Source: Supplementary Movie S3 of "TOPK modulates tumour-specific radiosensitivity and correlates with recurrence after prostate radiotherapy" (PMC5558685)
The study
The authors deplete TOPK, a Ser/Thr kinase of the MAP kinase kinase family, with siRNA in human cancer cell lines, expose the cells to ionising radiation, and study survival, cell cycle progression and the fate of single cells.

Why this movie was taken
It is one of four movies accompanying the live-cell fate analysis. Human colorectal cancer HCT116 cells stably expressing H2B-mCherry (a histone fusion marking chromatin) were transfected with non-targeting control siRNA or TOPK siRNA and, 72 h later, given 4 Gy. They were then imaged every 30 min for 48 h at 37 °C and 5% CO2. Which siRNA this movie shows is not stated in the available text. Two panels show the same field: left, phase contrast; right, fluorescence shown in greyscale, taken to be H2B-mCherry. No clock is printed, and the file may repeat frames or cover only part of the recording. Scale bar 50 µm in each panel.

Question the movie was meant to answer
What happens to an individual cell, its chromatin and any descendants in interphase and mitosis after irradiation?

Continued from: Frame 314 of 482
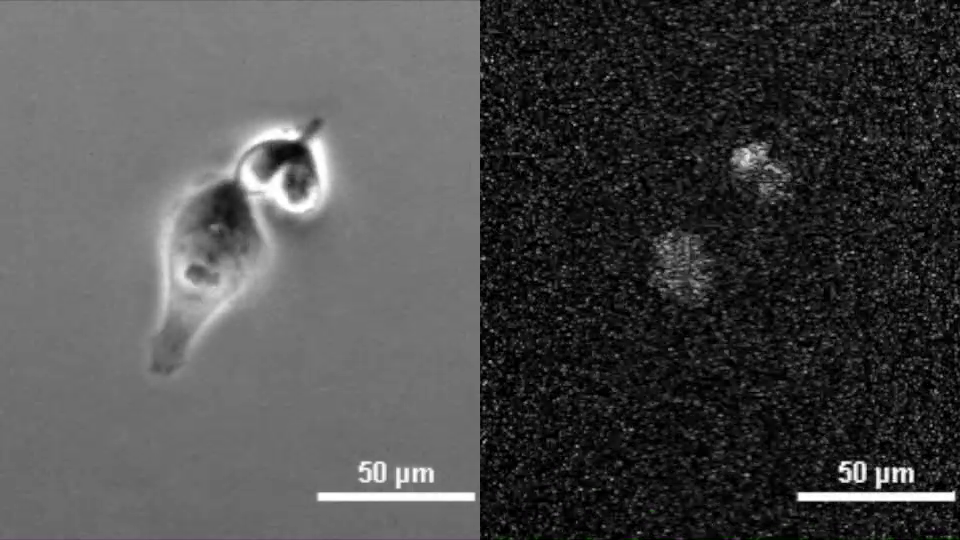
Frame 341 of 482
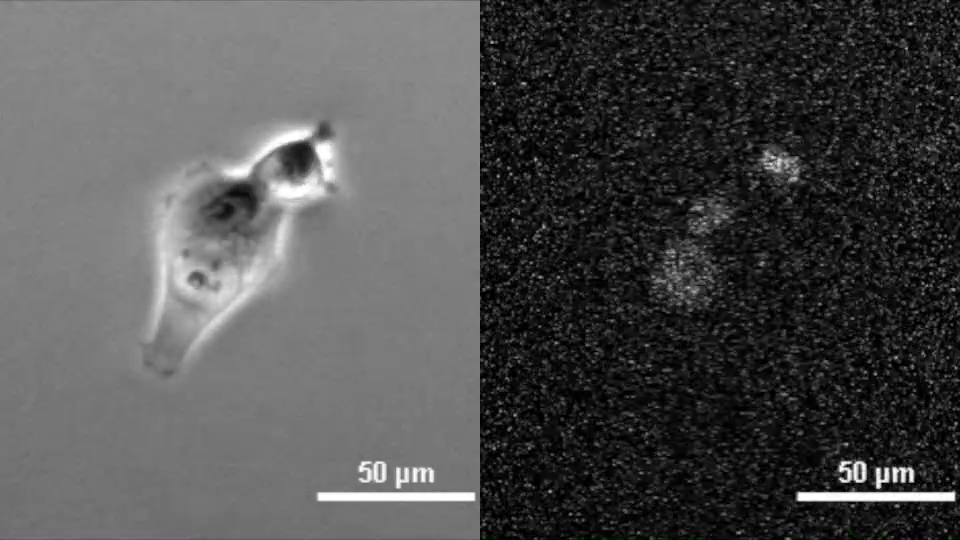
The daughters separate: the partner that had been rounded leaves the wedge-shaped cell and settles against or over their undivided sister. Its sharp rim becomes grainy and translucent as the lobe flattens, probably through new adhesion and actin-driven spreading, then disappears into the sister's outline. Its dimmer H2B mass travels about 20 µm with it, leaving the daughters' nuclei about 27 µm apart instead of 10. This wide separation makes a single lobed nucleus or mutual engulfment very unlikely; a thin cytoplasmic bridge could still stretch.

The enlarged body now holds a small nucleus beside the sister's large one, with dark curved folds over it. Overlapping cells are the simplest reading, but engulfment or cell fusion could look similar.

The other daughter stays thick and rounded around brighter, compact H2B, then stretches between two short processes, suggesting fixed adhesions with poor spreading. Its chromatin shows no clear mitotic figure or fragmentation, so neither division nor apoptosis is evident.

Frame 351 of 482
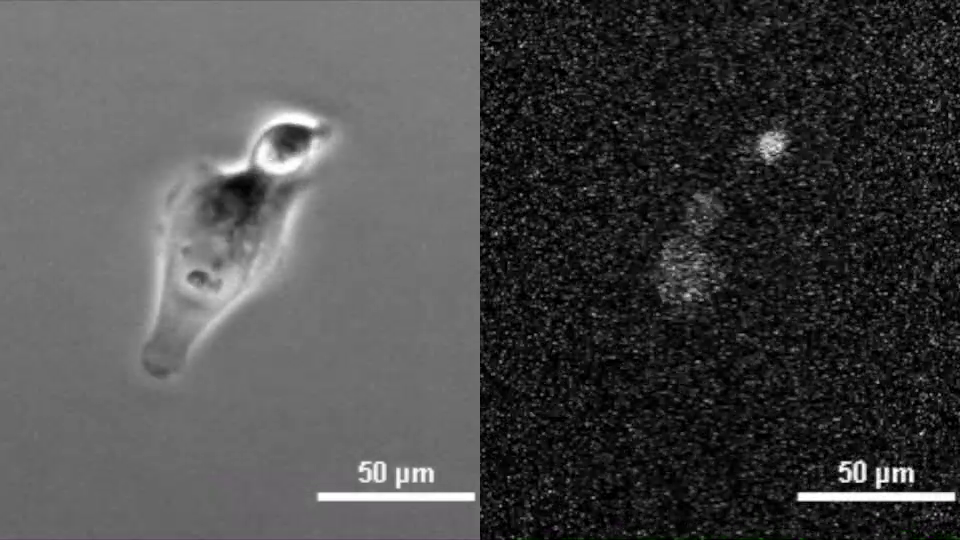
The daughter left outside the cluster lets go at its tip and rounds up, and its stretched nucleus springs back to a compact shape. Its two short processes collapse abruptly into a single tapered tip, probably through released adhesions and cortical actomyosin contraction, leaving a smooth, phase-bright oval body. Its H2B mass moves several micrometres and shortens from about 15 to 12.5 µm along its long axis, brightening at its peak while its summed signal stays the same. That much change is expected when rounding makes a nucleus narrower and thicker, so mitotic condensation or apoptotic pyknosis need not be invoked, although an early stage of either cannot be excluded. No metaphase plate, fragmentation or sustained blebbing appears.

The other two cells remain spread and joined to it. Their dim small nucleus and large diffuse nucleus stay side by side, so only the rounded daughter changes state; the dark folds gather near its contact, consistent with continued cell overlap.

Four new images fall in this interval: that is about 1 h if the file spans 48 h, or 2 h if images are 30 min apart, in which case my earlier 48 h-based times are half the true values.

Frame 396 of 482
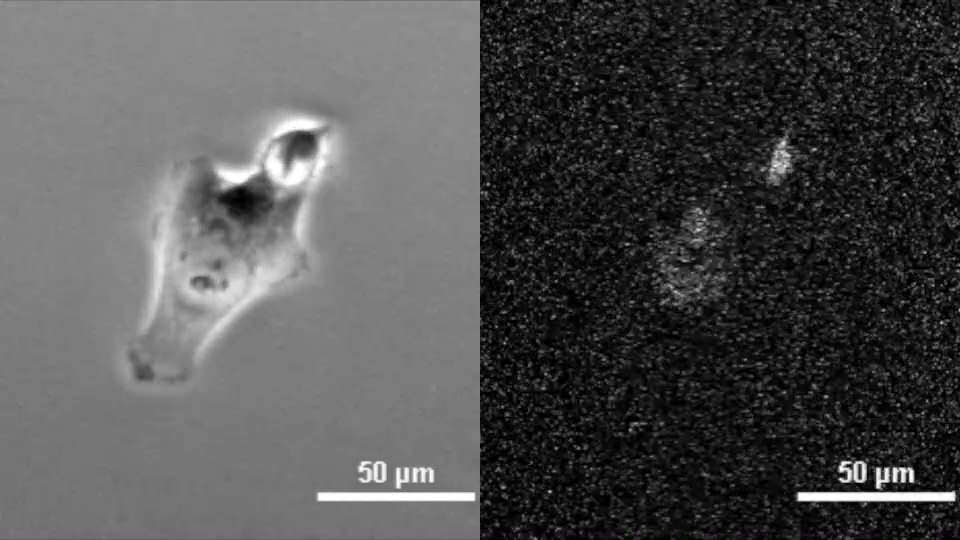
The rounded daughter persists without dividing or visibly dying, while the spread cells keep extending. It stays thick and phase-bright, tethered to the others, with its tapered tip extending and shortening. Over several hours on either time estimate, its compact H2B changes outline but never separates into two sets or disperses, and its peak and summed signal stay steady. A poorly attached interphase cell is therefore the simplest explanation; a mitotic delay or slow pyknosis would be expected to brighten or lose the signal and gains no support. At the end the H2B narrows into a streak about 15 µm long. It is no brighter than before, unlike the chromatin of the earlier mitotic cell as it condensed, so a nucleus squeezed along the cell's axis is likelier than a metaphase plate seen edge-on.

The undivided sister's foot broadens and develops a dark, ruffled edge, and a protrusion grows on its flank, consistent with actin-driven spreading. Its nucleolus-like spots persist, supporting interphase. The small nucleus ends closer to, or overlapping, the large one. Cell overlap, engulfment and fusion remain unresolved.

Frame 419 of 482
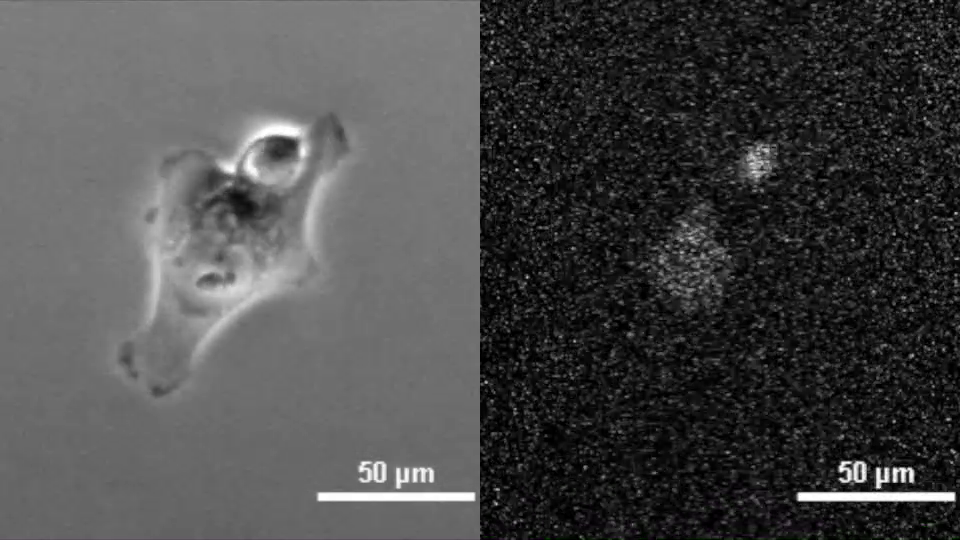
The spread body pushes an actin-rich arm past the rounded daughter, while that daughter stays thick and does not divide. Small dark ruffles appear beyond the daughter's tip, then merge into a broad lamella continuous with the spread body's flank. This probably reflects Arp2/3-driven protrusion gaining new adhesions, and similar ruffles keep remodelling at the foot and opposite corner. The tip I assigned to the rounded daughter may therefore have belonged to this arm running beside or beneath it, though a protrusion from the daughter itself is possible.

As the arm widens, the daughter becomes a rounder, phase-bright body and shifts about 7 µm toward the dark folds. Its H2B streak shortens into one compact mass without splitting and with the same summed signal, as expected of a squeezed interphase nucleus relaxing rather than of a metaphase plate entering anaphase.

The small and large H2B masses now merge into one teardrop, probably by overlap. The persistent nucleolus-like spots still support interphase, but fusion and engulfment stay unresolved.

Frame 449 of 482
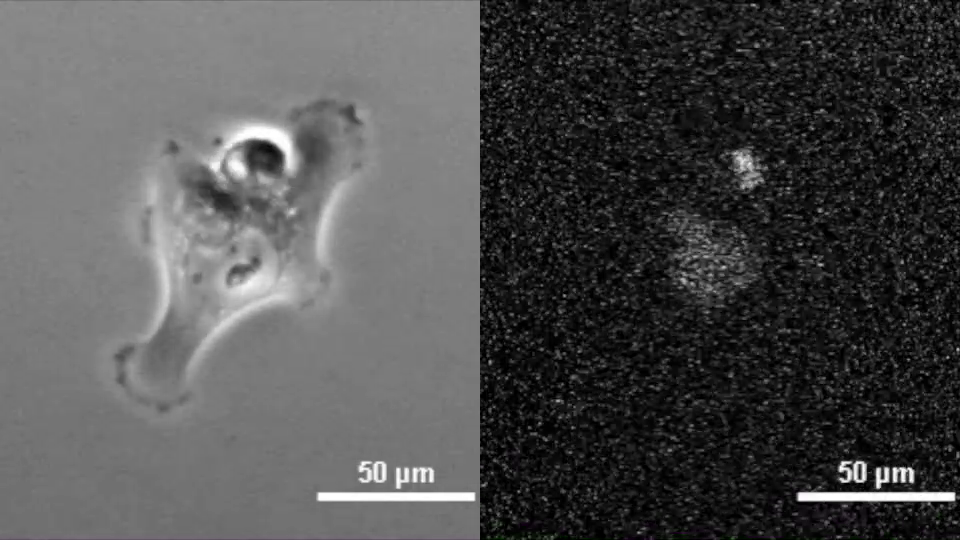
The spread body anchors itself in several directions while the rounded daughter still neither divides nor spreads. The arm beside that daughter widens from about 10 to nearly 20 µm, with ruffles along its edge, and its base darkens late as thicker cytoplasm probably flows in. The smooth concave edges between the arm, flank and foot suggest contractile actomyosin arcs strung between adhesions.

The rounded daughter shifts about 5 µm back from the arm. Its contents gather into a dark, rounder body, over which the H2B lies, beside a phase-bright crescent within the same outline. Vacuolation or partial engulfment by the spread body could give this appearance, but the compact H2B only changes outline: it neither shrinks and brightens nor loses signal, so pyknosis gains no support.

The sister's large nucleus keeps its nucleolus-like spots, which tilt and move about 9 µm, suggesting nuclear rotation. The smaller H2B extension swings toward the opposite flank, fitting two overlapping nuclei, though one lobed nucleus remains possible. No mitosis is evident, consistent with prolonged interphase.

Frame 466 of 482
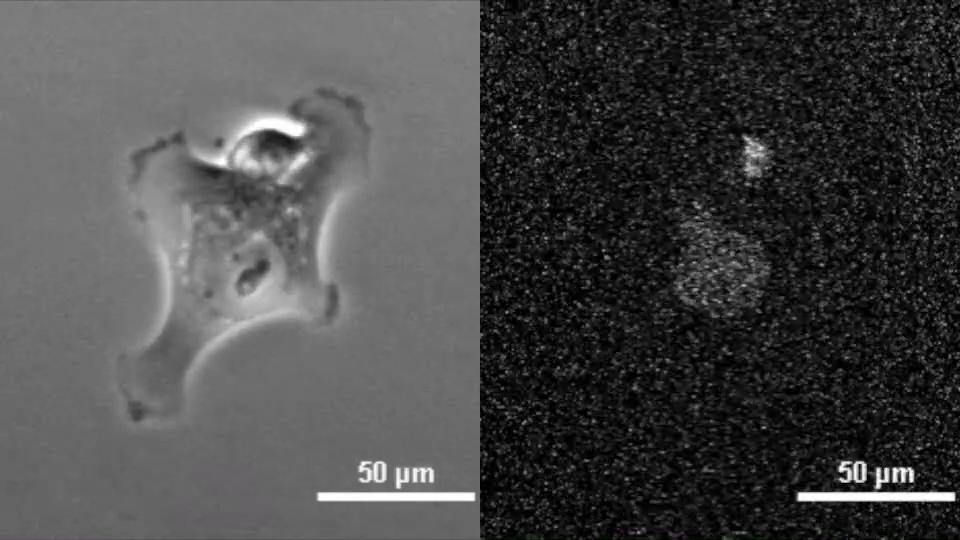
The spread body gains another adhesive front while the rounded daughter is drawn out between its arms, still without dividing. The shoulder opposite the arm broadens into a ruffled lobe, probably by Arp2/3-driven protrusion, while ruffles at the foot and flank come and go. Late on, straight dark striations run from this shoulder toward the daughter, suggesting actomyosin tension.

The daughter changes from a round body into a lens about 25 µm long. Its compact H2B moves about 5 µm outward with the dark body and only changes outline. Phase-bright pockets now flank that dark body, so vacuolation is possible, but the chromatin neither shrinks, brightens nor fragments. Its free edge keeps a strong halo, arguing against complete engulfment.

The sister's nucleus shows a rounded outline about 30 µm across, matching its dim H2B, with nucleolus-like spots inside. The H2B is spread thinly over this wide area without a matching rise in its summed signal, so flattening explains the size better than extra DNA. In other work irradiated HCT116 cells mainly enter a p53- and p21-dependent senescence [PMC4941286], which would fit, but nothing here reports it. The small H2B extension persists beyond the outline, favouring a second nucleus over a lobe, though not conclusively.

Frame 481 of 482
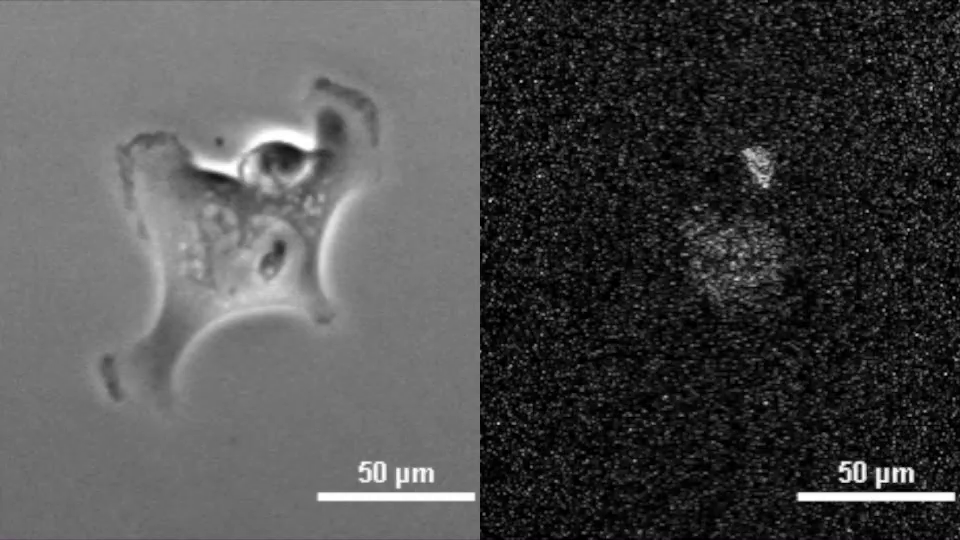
The spread body keeps remodelling its adhesive fronts while the rounded daughter persists beside the arm, again without dividing or clearly dying. The arm contracts to a forked tip, refills as a broad lamella, then thins to a hooked ruffle with a dark thickening behind it, and the foot narrows late. Cycles of actin protrusion and actomyosin retraction are the likely cause. The daughter shifts about 5 µm toward the arm; its H2B stays compact and merely elongates obliquely. Its dark body and phase-bright crescent remain, but its chromatin keeps the same summed signal, without the brightening or loss expected in pyknosis.

The sister's nucleolus-like spots move about 8 µm within the spread body. Its dim H2B intermittently shows two lobes, while a rounded outline about 20 µm across encloses the spots beside a second curved outline. The 30 µm outline I assigned to one enlarged nucleus may therefore include two overlapping nuclei or a folded, lobed one, a further reason not to infer extra DNA from its size.

Overall, one early division was followed by prolonged interphase-like behaviour, without resolved chromatin fragmentation. This fits sustained arrest after irradiation, but cannot establish p21 activity or TOPK status.

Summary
HCT116 cells normally coordinate DNA repair, checkpoint control and adhesion. After irradiation, ATM/ATR signalling and p53–p21 can delay or block division (other work; not reported here). The movie begins with two probable sister cells in interphase, poorly spread and with equal summed H2B (frame 1). One rounds and condenses its chromatin at frames 79–81 and has cleaved into two by frame 84, while its sister stays in interphase. That is about 8 h if the file spans 48 h; the file holds 193 distinct images, so they are either 15 min apart, or, at the stated 30 min, all times double. The cells then cluster; three nuclei show briefly at about frames 99–109 and stay distinguishable from about frame 226. Around frames 314–341 (31–34 h on the 48 h estimate) the daughters part: one flattens against or over the undivided sister, while the other stays round with compact, brighter H2B. To the end, actin-driven protrusion, adhesion and contraction probably build the broad, multi-armed spread body. No second mitosis or clear death is resolved.

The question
The movie answers the question partly. One cell divided after irradiation: its two compact H2B sets lie in separate bodies at frame 84 with similar summed signals, about 46:54. No metaphase plate or moving anaphase was caught, so small segregation errors cannot be judged. Its two daughters and undivided sister then stayed in interphase-like states: three H2B masses are separate at frame 351, and nucleolus-like spots persist in the spread body at frame 481. No chromatin fragmentation or convincing micronucleus appears, but noise could hide small ones. The rounded daughter is most simply a poorly attached interphase cell: its summed H2B and size stay steady from frame 331 to the end, whereas a dying cell in Movie S1 of the same paper loses over two thirds of its H2B signal. Whether the spread body is overlapping, engulfed or fused cells stays open. One lineage of unstated siRNA cannot show an effect of TOPK.

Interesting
First, the presumed daughters diverge: one spreads with dim H2B, while the other stays round with compact, brighter H2B (frames 351, 481). The difference is not only compaction, because the round one's summed signal is about twice the other's, although the two newborn sets were nearly equal at frame 84. One daughter may have made more histone, perhaps with DNA replication, while the other did not; unequal inherited damage or measurement bias between thick and flat cells could also contribute. I am fairly sure of the difference, not its cause. Tracking many daughter pairs with EdU, 53BP1, caspase and integrin reporters would test it.

Second, one daughter seems to merge into its aunt cell, the undivided sister of its mother, and their H2B masses later overlap (frames 341–481). Overlap is likeliest; fusion or engulfment would provide a route to multinucleate or polyploid cells. Confidence in any true merger is low. Mixing cells with two membrane and cytoplasmic labels, imaged in 3D, would decide.

Third, the undivided sister enlarges greatly without dividing, suggesting G2 arrest and perhaps senescence-like growth (frames 166, 299, 481); in other work irradiated wild-type HCT116 cells mainly become senescent through p53 and p21 [PMC4941286]. Around frames 234–266 her nucleus holds about as much H2B as both daughters together, as expected if she kept replicated DNA. Her nuclear area later about doubles while the group's summed H2B rises only about 15%, so flattening explains much of the growth, and the added cell also contributes; senescence is only moderately plausible. p21, EdU, DNA content and β-galactosidase measurements at the endpoint, with control and TOPK siRNA, would test it.

